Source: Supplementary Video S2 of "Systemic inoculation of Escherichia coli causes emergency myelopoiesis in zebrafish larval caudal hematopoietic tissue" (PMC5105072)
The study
The authors inject non-pathogenic E. coli into the bloodstream of zebrafish larvae at 2 days post-fertilisation, at a vessel-rich site near the ear, and examine how blood cells and their progenitors respond in the caudal hematopoietic tissue (CHT), a transient blood-forming tissue between the caudal artery and caudal vein.

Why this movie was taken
It is part of the basic description of the infection model, and is the neutrophil counterpart of a macrophage movie. The larva is Tg(lyz:eGFP), so neutrophils are green; the injected bacteria carry Dsred (red). Single panel: confocal fluorescence over a greyscale transmitted-light image of the CHT region, in an anaesthetised larva mounted in agarose, 20x objective. White arrowheads are the authors' pointers. Imaging runs from about 0.5 to 6 h after injection, one image about every 5 min; the printed clock (apparently h:min) goes from 00:00 to 05:24. Scale bar probably 20 µm (stated for the matching figure).

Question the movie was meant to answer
How do neutrophils in the CHT behave towards the bacteria during the first hours after injection into the blood?

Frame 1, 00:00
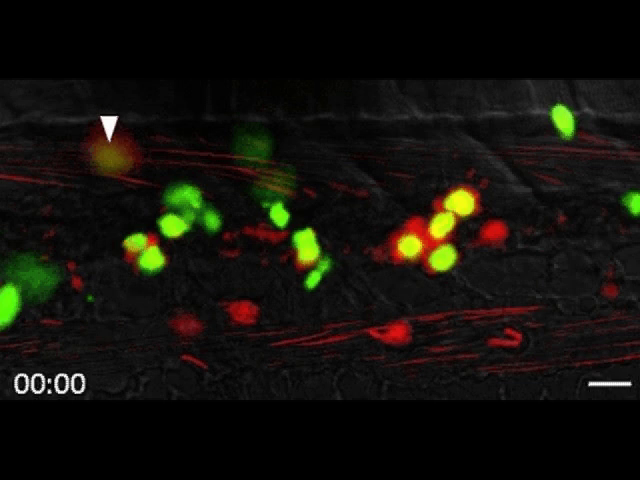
The caudal hematopoietic tissue is a temporary blood-forming niche in which stem and progenitor cells, macrophages and neutrophils lie among stromal cells and a venous plexus, between the caudal artery and the caudal vein. Neutrophils, reported here by lyz-driven eGFP, normally rest or wander here as a reserve; lyz reporters can also mark some macrophages (PMC1877083), so an odd eGFP cell may be one. Work in other zebrafish infections shows that how well each phagocyte engulfs bacteria depends on where it meets them, neutrophils doing so mainly on surfaces (PMC4073276 and work it cites), whereas macrophages and venous scavenger endothelium clear particles from the blood (PMC9665412). The movie tests what neutrophils do when Dsred-labelled E. coli arrive by the bloodstream.

About half an hour after injection, circulation is still delivering bacteria: Dsred forms long streaks along both vessels, as expected of bacteria, free or carried by cells, swept along during the scan. Much Dsred has already settled in the tissue. Cell-sized Dsred bodies without eGFP are probably macrophages, endothelial cells or other unlabelled cells holding bacteria. Several neutrophils, mostly rounded, sit in small groups, and the group farther along the tissue is heavily associated with Dsred, much of it around and between the cells, while other neutrophils carry little or none. Contact has therefore begun, unevenly. Overlap alone cannot separate engulfed bacteria from adherent ones or from a loaded neighbour, including at the blurred, out-of-focus double-positive cell the authors point to by the artery.

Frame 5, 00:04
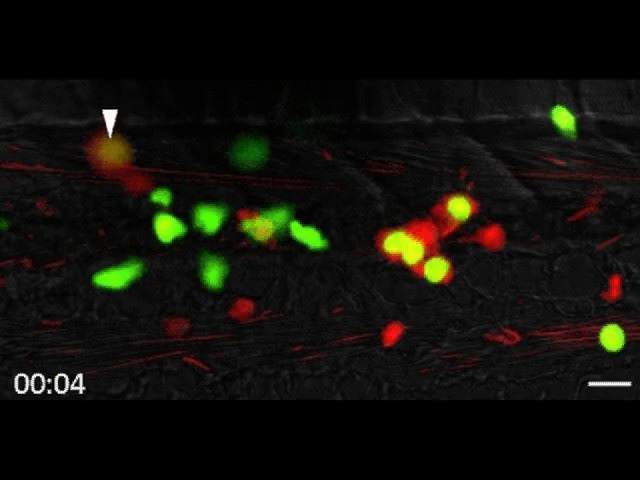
Within one sampling interval, the neutrophils nearly all change position. Those with little Dsred are actively crawling: the loose group nearest the arrowed cell has broken up, and its neighbourhood now holds separate, angular or elongated neutrophils, the shapes expected from actin-driven migration. Shifts of tens of micrometres in about five minutes fit known neutrophil speeds, although individual cells cannot be matched with certainty. One neutrophil now overlaps Dsred in the mid-tissue, where bacteria had settled, so it may be sampling them; uptake is not shown.

The heavily Dsred-associated neutrophils stay rounded and clustered, but they rearrange too: whichever way they are matched, at least one has moved some 15 µm or more within the group. Probably they are kept together by a shared bacterial deposit or a loaded macrophage, or are busy with uptake. Several Dsred-only bodies along the vein stay put, supporting resident or adherent capturing cells. A round neutrophil has newly appeared at the vein, either from the blood or the adjacent tissue. Dsred streaks persist, so bacteria are still circulating.

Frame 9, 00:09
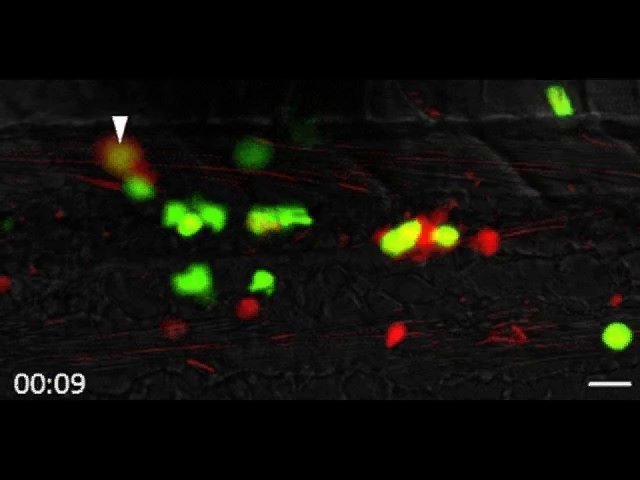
The neutrophils keep exploring the tissue, and the bacteria-rich cluster rearranges again. Its outlying neutrophils are no longer separate: four eGFP profiles have become a compact row of two or three, with some cells probably overlapping or out of the plane. The Dsred arms that reached those outliers have gone too, while a Dsred core remains between the neutrophils. Either the neutrophils brought attached or engulfed bacteria inward, or a loaded macrophage retracted its processes; uptake remains unproven.

Nearer the arrowed cell, three neutrophils now touch, and a small one has reached the Dsred body beside it. This could be attraction to bacterial products or signals from loaded cells, but one approach cannot exclude chance encounter. The mid-tissue neutrophil keeps its Dsred overlap, making passing contact less likely.

The round neutrophil at the vein has barely moved, so it is probably adherent or lodged rather than circulating. Persistent Dsred streaks indicate continuing transport in blood.

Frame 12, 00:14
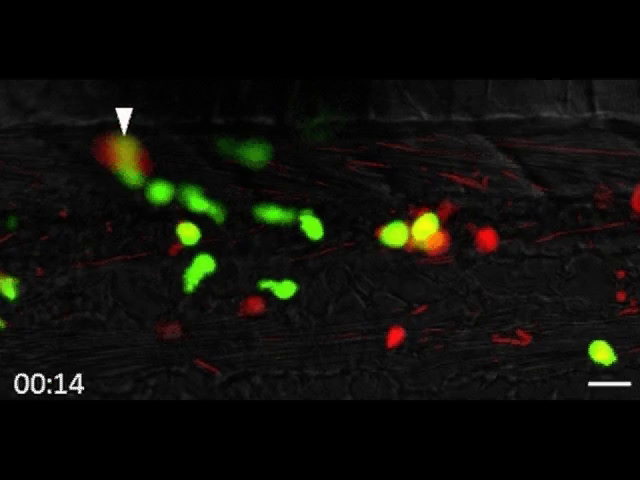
The neutrophils go on patrolling, and their contacts with bacteria prove mostly brief. The touching trio has separated into a round cell, an elongated one and a rounded neutrophil with a mixed eGFP/Dsred signal and a small Dsred fragment beside it, which could be attached, partly engulfed or merely adjacent. The mid-tissue neutrophils have lost their Dsred overlap, so my case against passing contact there is weakened. The small neutrophil near the Dsred body has shifted about 10 µm away, trailing a narrow extension, probably its rear, while the Dsred body stays behind.

At the arrowed cell, eGFP now extends into the Dsred-rich body, suggesting that a neighbouring neutrophil has moved against or over it.

The bacteria-rich cluster persists, but much of its Dsred core is now a rounded body with some eGFP: a heavily loaded neutrophil, or a macrophage overlapped by one. The vein neutrophil has become oval and moved about 12 µm in five minutes, favouring crawling over passive lodging. Dsred-only bodies along the vein remain in place.

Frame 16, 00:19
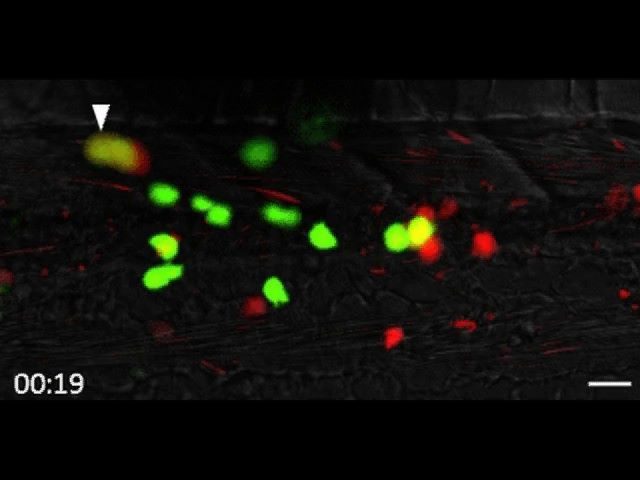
Neutrophils continue short-range searching, and one now appears to handle bacteria as it moves. The mixed eGFP/Dsred neutrophil has travelled about 12 µm, still with Dsred signal, and now covers the place where the small fragment lay. A Dsred patch indents its outline and another lies at its edge, which suggests attachment or uptake in progress, though overlap in depth remains possible. A Dsred-poor neutrophil has crawled up beside it.

In the bacteria-rich cluster, the rounded mixed body has lost its eGFP overlap and is Dsred-only again. This favours a loaded macrophage that had been overlapped over the heavily loaded neutrophil I proposed, while one adjoining neutrophil remains strongly double-positive.

The small neutrophil is back beside its Dsred body with its narrow extension gone, so that extension may have been a leading protrusion rather than its rear. At the arrowed cell, eGFP and Dsred now largely coincide and have shifted together, consistent with one loaded neutrophil or two closely attached cells. The vein neutrophil has disappeared, either crawling out of view or detaching into flow.

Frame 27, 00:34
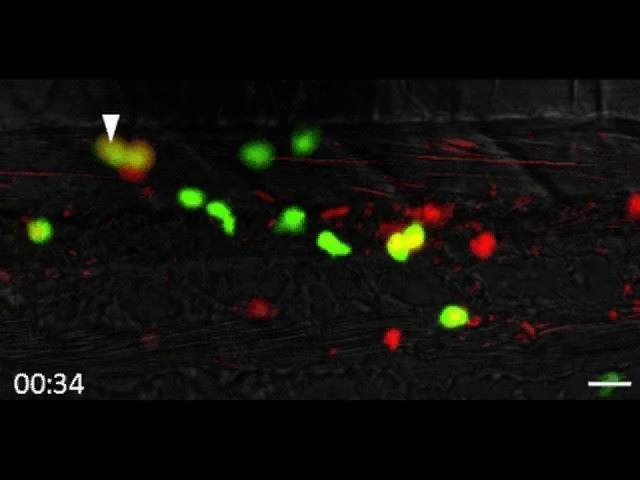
Neutrophils now differ in how far they roam, and one probably carries bacteria as it goes. The mixed eGFP/Dsred neutrophil crawls roughly 60 µm away along the tissue in 15 minutes, fastest in the middle of the interval. At 00:24 its eGFP partly surrounds the Dsred, and a mixed signal persists as it travels; this favours uptake or firm attachment over chance overlap.

Its Dsred-poor neighbour crawls toward the vein, extends thin protrusions, broadens, then leaves view. The small neutrophil becomes branched and disappears from its spot, while the Dsred body it visited stays: another contact without visible clearance. A round neutrophil later appears at the vein beside Dsred fragments, origin unknown.

In the bacteria-rich cluster, the Dsred-only body beneath the neutrophils is gone by 00:34, and both neutrophils are double-positive. They may have taken up its bacteria, or now overlap the loaded macrophage I proposed. The arrowed signal resolves into two touching double-positive lobes, so two cells are likelier than one.

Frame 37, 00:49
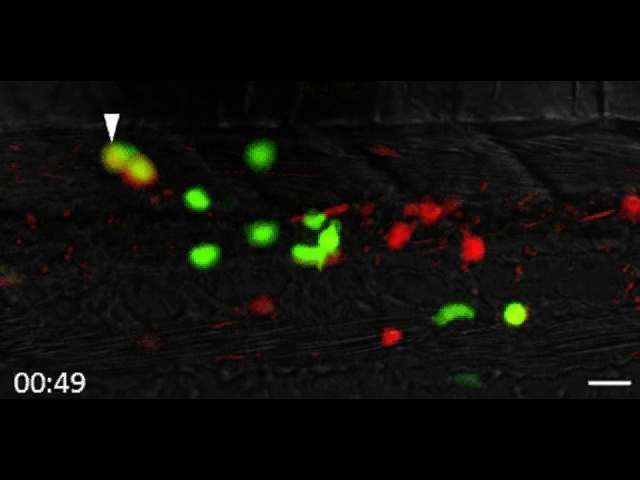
The neutrophils redistribute among bacterial deposits while the blood clears. Long Dsred streaks along the vessels fall sharply by 00:49, and small Dsred specks become more numerous through the tissue, so circulating bacteria are probably lodging here or elsewhere. At 00:44 one long streak beside the artery is both eGFP- and Dsred-positive, as expected of a neutrophil swept along with bacteria, though one frame cannot prove it.

By 00:39 the double-positive pair in the bacteria-rich cluster has given way to fainter eGFP over a Dsred body, and by 00:44 only Dsred remains. My suggestion that this pair had taken up the bacteria is therefore weakened; overlap with another loaded cell fits better, though partial uptake is not excluded.

Mid-tissue, a neutrophil rounds up against a Dsred strand, a second with a narrow tail is there by 00:44, and by 00:49 about three eGFP profiles crowd around a Dsred body newly visible there. This would fit local attraction, but chance crowding remains possible. Another neutrophil touches a Dsred body near the vein at 00:44 and is gone by 00:49, leaving it behind. A neighbour crawls about 20 µm, hooking, stretching, then rounding. The arrowed pair stays double-positive and nearly stationary, the most durable association so far.

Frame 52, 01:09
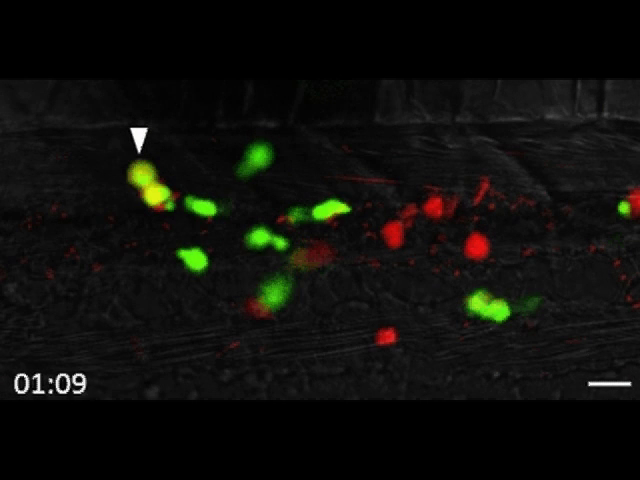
The neutrophil gathering proves temporary, while the arrowed pair starts to travel with its bacterial load. Mid-tissue, the trio loosens by 00:54, exposing a faint Dsred body with only weak eGFP beside it. One neutrophil then crawls onto the nearby Dsred strand and by 01:09 stretches along it. Little separate strand remains, just a Dsred edge on the neutrophil; it may be collecting bacteria from a surface, which neutrophils are known to do well, but it could simply be covering them.

Near the vein, an angular neutrophil touches a Dsred body at 01:04 and is gone five minutes later, leaving it behind. Close by, a pair of neutrophils carries a small, weak mixed patch, possibly ingested bacteria. Another neutrophil newly overlaps a dim Dsred body. The larger Dsred-only bodies stay put, mostly unvisited, as expected of resident capturing cells.

The arrowed pair turns by 00:54 and moves about 14 µm toward the other neutrophils in stages, reaching its new place by 01:09, so "nearly stationary" no longer holds. Its signals travel together, favouring firm attachment or uptake.

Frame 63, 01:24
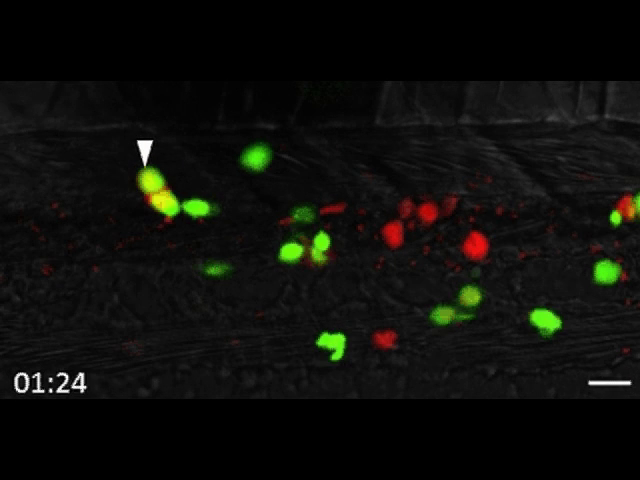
Neutrophils converge again on the mid-tissue Dsred body, which fits short-lived local attraction, though chance crowding remains possible. At 01:14 a chain of neutrophils reaches it from one side while others stretch down to it from the strand; by 01:24 two or three profiles still press around it. Its Dsred now looks patchy and partly mixed with eGFP, so bacteria may be changing hands or merely overlapped. The strand is bare again by 01:19, so that neutrophil was mostly covering it rather than collecting it.

In the vessels, long Dsred streaks have become scarce by 01:24 while settled Dsred bodies keep their brightness, so bacteria have probably left the circulation rather than faded, although slower flow could contribute.

Near the vein, a neutrophil leaves its Dsred body by 01:14; the body vanishes only afterwards, perhaps a loaded cell moving out of plane. A branched neutrophil appears beyond the vein, crawls about 13 µm toward another Dsred body, then stops short.

The arrowed lobes part and rejoin, confirming two separable units. One shows a Dsred rim around an eGFP-rich core, so a neutrophil against or inside another loaded cell is also possible.

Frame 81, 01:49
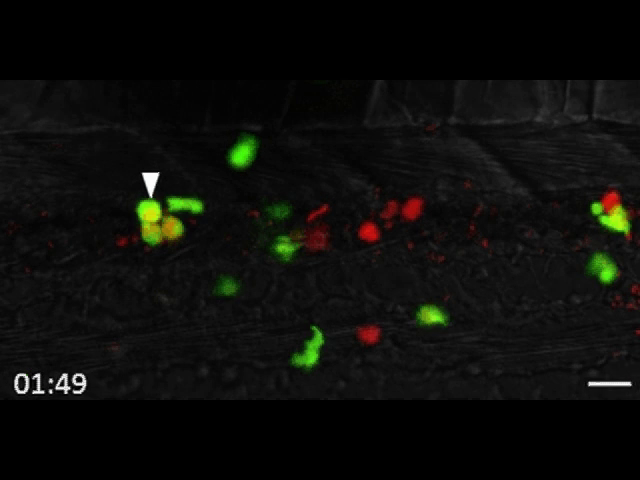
Bacteria-laden neutrophils regroup, and the arrowed cell now gives the strongest evidence yet for uptake. From 01:29 it draws away from its partner, and by 01:34 it is a free, rounded neutrophil with a Dsred centre inside an eGFP rim. It keeps that load while crawling back, so an overlapping macrophage becomes unlikely, though one plane cannot fully prove internalisation. The remaining partner resolves by 01:39 into two double-positive bodies, so my count of two was too low; a third was probably hidden. The arrowed cell rejoins them by 01:49. The neighbouring neutrophil touches this group until 01:34, yet leaves without obvious Dsred.

Mid-tissue, the gathering thins again by 01:49, leaving the Dsred body largely exposed: visiting still does not mean clearing. A large Dsred-only body vanishes by 01:39 with only a dim, Dsred-poor neutrophil nearby, so it more likely moved away than was eaten. The branched neutrophil beyond the vein keeps reshaping without reaching its neighbouring Dsred body.

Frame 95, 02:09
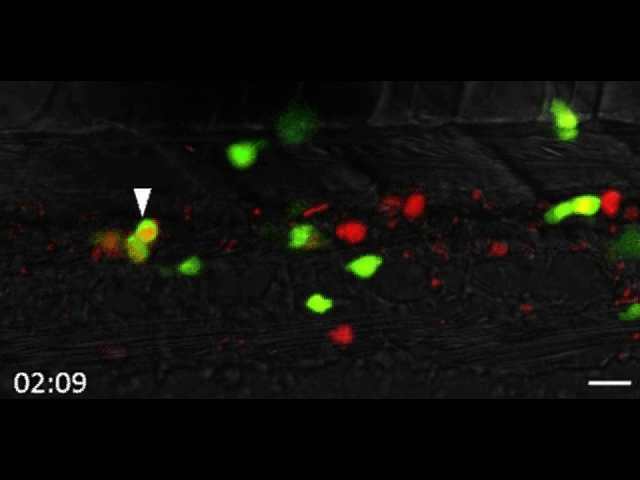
Neutrophils keep turning over among the bacterial deposits, while the arrowed cell holds its load. Still rounded, with a Dsred centre inside an eGFP rim, it shifts about 10 µm with one double-positive partner, further supporting uptake. The trio is compact until 01:54; by 01:59 a dim, Dsred-rich body lies at its far side, and by 02:09 it is separate, probably the third member slipping out of focus. The neighbouring neutrophil touches the group again, then stretches and crawls toward the vein, again without obvious Dsred.

Mid-tissue, a neutrophil moves onto the dim Dsred body by 01:59, and afterwards only a small mixed patch remains. Bacteria may have been taken up here, but the body could also have left the plane.

Two Dsred-only bodies, one near the vein and one left behind by the original bacteria-rich cluster, creep roughly 10 µm, the latter toward the mid-tissue. They are probably inside cells, and mobile ones rather than vessel lining.

At the far end of the tissue, well beyond that cluster, a neutrophil with a mixed signal comes into view at 01:49, presses on a Dsred body and by 02:09 stretches away along the tissue, leaving the body behind.

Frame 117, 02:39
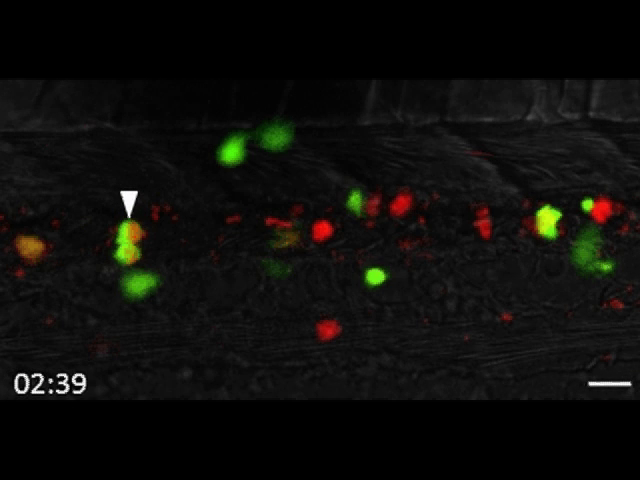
Dsred-poor neutrophils keep scanning and leave, while loaded ones hold their bacteria. Near the vein, two meet beside a Dsred body at 02:14, separate within five minutes and become bent or branched crawlers without obvious Dsred; the body remains. Mid-tissue, a neutrophil overlaps the strand at 02:19, presses at 02:24 against the large Dsred body that has crept in from the original bacteria-rich cluster, then returns to the mixed patch at 02:29. All three outlast the visit, so my suggestion of uptake there is weakened and the patch is probably a separate, dim loaded cell. The strand does not lie still, however: it turns and slides about 12 µm, so neutrophils may be dragging it.

The arrowed pair stays compact and double-positive while its Dsred-poor neighbour rests against or beside it. The third member did not simply slip out of focus: it travels roughly 30 µm away in steps, still carrying its mixed signal.

At the far end, the double-positive neutrophil pulls off a Dsred body by 02:19, keeping its mixed signal, and crawls on. A small round eGFP piece stays on that body through 02:39. It has sat there since 00:59, before this neutrophil arrived, so it was not shed by this cell; it may be an older fragment or part of another cell mostly out of plane.

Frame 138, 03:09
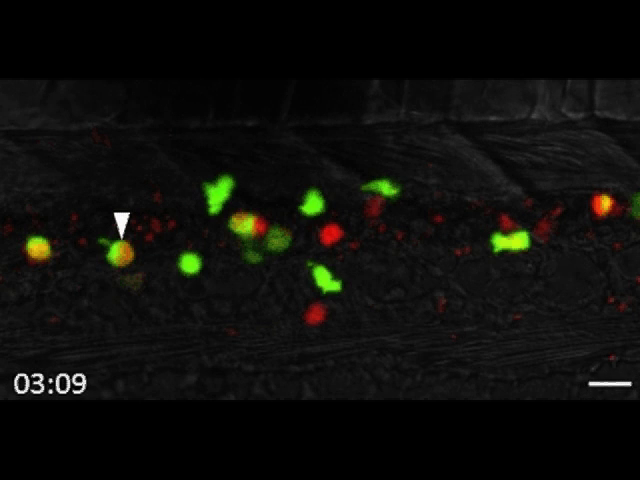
Neutrophils revisit the mid-tissue bacteria, and one may collect some from a surface. The dim mixed patch is replaced by 02:49 by a Dsred-rich, weakly eGFP-positive cell about 25 µm nearer the arrowed cell, probably the same loaded cell on the move. By 02:54 a neutrophil lies over it and meets the end of the bacterial strand. By 02:59 the strand is gone and a nearby neutrophil carries a small Dsred patch. This suggests uptake, but the strand could also have detached. By 03:09 two neutrophils that had waited outside the bacteria-bearing band seem to have moved in about 20 µm, mostly in the last five minutes, perhaps attracted there.

The arrowed neutrophil keeps its load. Its partner separates by 02:44, probably into the dim mixed body just beneath, while Dsred-poor neighbours touch and leave. The travelling third member settles, still double-positive.

At the far end, the small eGFP piece shifts from the Dsred body's edge to its middle by 02:59 and stays ringed by Dsred. This favours a cell fragment, possibly engulfed by the loaded cell, although overlap in depth remains possible. The mixed neutrophil that left this body keeps crawling. The large mid-tissue Dsred body persists.

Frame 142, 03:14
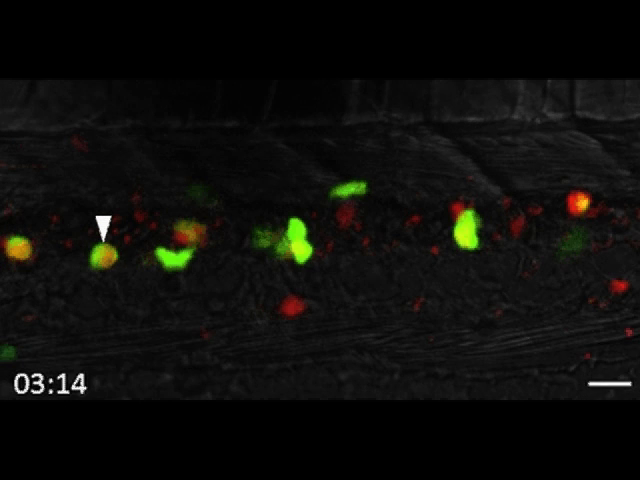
Two neutrophils converge from opposite sides on the large mid-tissue Dsred body, the one left by the original bacteria-rich cluster and last touched at 02:24. After discounting a shift of the whole larva by about 10 µm, each has moved roughly 12 µm inward. They now touch where the Dsred body is expected, and no separate Dsred-only body remains. The lower cell has a mixed signal, so it may be engulfing bacteria or simply lying over them. Earlier visits, here and at the dimmer deposit that once lay nearby, left the bacteria exposed again, so only a lasting load would show uptake. Approach from both sides fits local attraction, although two cells could still meet by chance.

Nearby, the previously round neutrophil flattens into a crescent beneath a mixed body that has apparently moved about 17 µm toward it, without obvious Dsred transfer. Another neutrophil fades in place, probably moving out of focus.

The arrowed neutrophil loses its small protrusion but keeps its load and stays in place, like the other rounded double-positive cell. At the far end, the Dsred-ringed eGFP piece persists.

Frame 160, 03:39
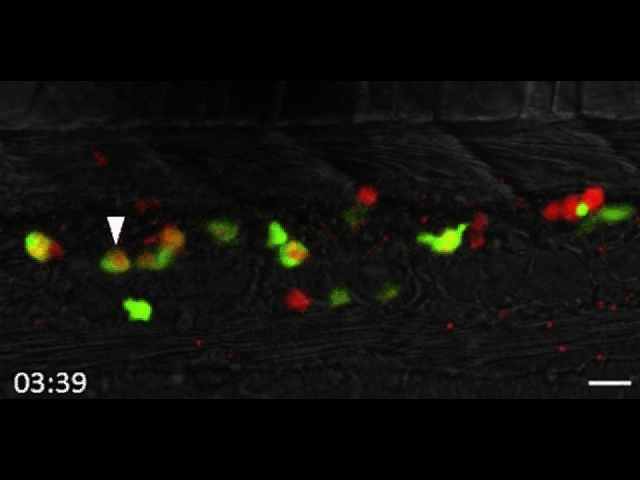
One of the two mid-tissue neutrophils now keeps Dsred for longer than any earlier visit there. By 03:19 a Dsred patch lies among the crowded neutrophils; from 03:29 to 03:39 it sits as a core inside one rounded cell's eGFP rim, while a second neutrophil stays close beside it. The patch is nearly as large as the Dsred-only body was, so the neutrophil may be holding a loaded cell or its remains rather than loose bacteria. This favours uptake, but the cell has hardly travelled, so it may instead be wrapped around the deposit.

The mixed, double-positive cell crawls a further 15 µm toward the arrowed neutrophil, keeping its load. The arrowed neutrophil keeps its Dsred core as it flattens and its eGFP rim thins. Its Dsred-poor neighbour wanders off, returns to touch it, then crawls about 20 µm toward the vein by 03:34, without obvious Dsred. Near the artery, another neutrophil reaches a Dsred body and fades away, leaving it behind.

At the far end, the eGFP piece moves to the Dsred body's edge by 03:19 and lies clear of it at 03:34, weakening my engulfed-fragment reading. By 03:39 it overlaps an enlarged Dsred row, probably several loaded cells, with an elongated neutrophil alongside.

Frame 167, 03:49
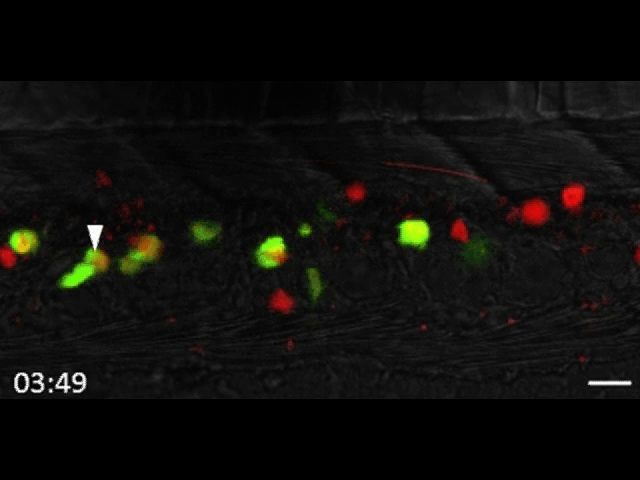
The apparent bacterial core in the mid-tissue neutrophil now looks less secure as evidence of uptake. By 03:44 the Dsred patch lies at the edge of an eGFP profile stretched away from it, and by 03:49 at the edge of a compact one. After discounting a shift of the larva, the patch has hardly moved while the neutrophils reshape around it, which favours a deposit or loaded cell being gripped or wrapped, although an off-centre internal load remains possible.

The neutrophil farthest along the tissue beyond the arrowed cell gives better evidence: its Dsred core stays within an eGFP rim while a Dsred body disappears from one side of it and another appears on the other. The mixed cell has now reached the arrowed neutrophil and becomes its new double-positive partner, having carried its load more than 30 µm since 03:04. The arrowed neutrophil also keeps its load, while a bright, elongated neutrophil, probably its returning neighbour from the vein, presses against it.

Elsewhere contact ends without clearance. A branched neutrophil, itself mixed and probably the one that left the far-end Dsred body, draws back and rounds up, leaving another Dsred body. The far-end row resolves into two Dsred-only bodies, without the eGFP piece or elongated neutrophil, fitting loaded cells only transiently overlapped.

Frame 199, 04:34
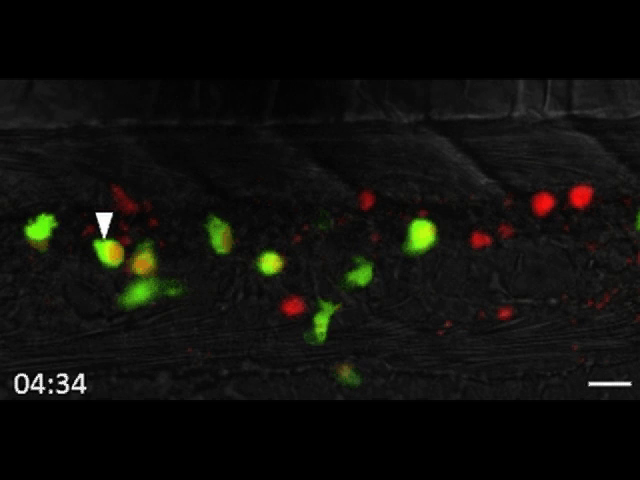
Neutrophils that hold bacteria keep them, and the mid-tissue cell now makes a better case for uptake. By 03:54 its eGFP curves around the Dsred patch like a phagocytic cup, and by 04:04 the cell is compact with a mixed core. It keeps that mixed signal while shifting several micrometres relative to the tissue, so the gripped-deposit reading I favoured at 03:49 is weakened, though overlap in depth remains possible.

The arrowed neutrophil flattens and rounds repeatedly around its Dsred core after its bright neighbour withdraws. Between it and the mid-tissue cell, a neutrophil shows a clearer Dsred patch from about 04:04. It already gave a weak mixed signal, and may be the one that met the strand at 02:54, so this is probably an older load coming into view. Beyond the arrowed cell, a bright Dsred-poor neutrophil lies over the loaded one by 04:29, leaving its mixed signal dim beneath. Other Dsred-poor neutrophils keep crawling and touching loaded cells.

The large Dsred-only bodies by the artery persist unvisited, held by cells this reporter does not show. The long Dsred streak at 03:49 is not followed by another, and such streaks have been rare since about 01:25, which fits few circulating bacteria.

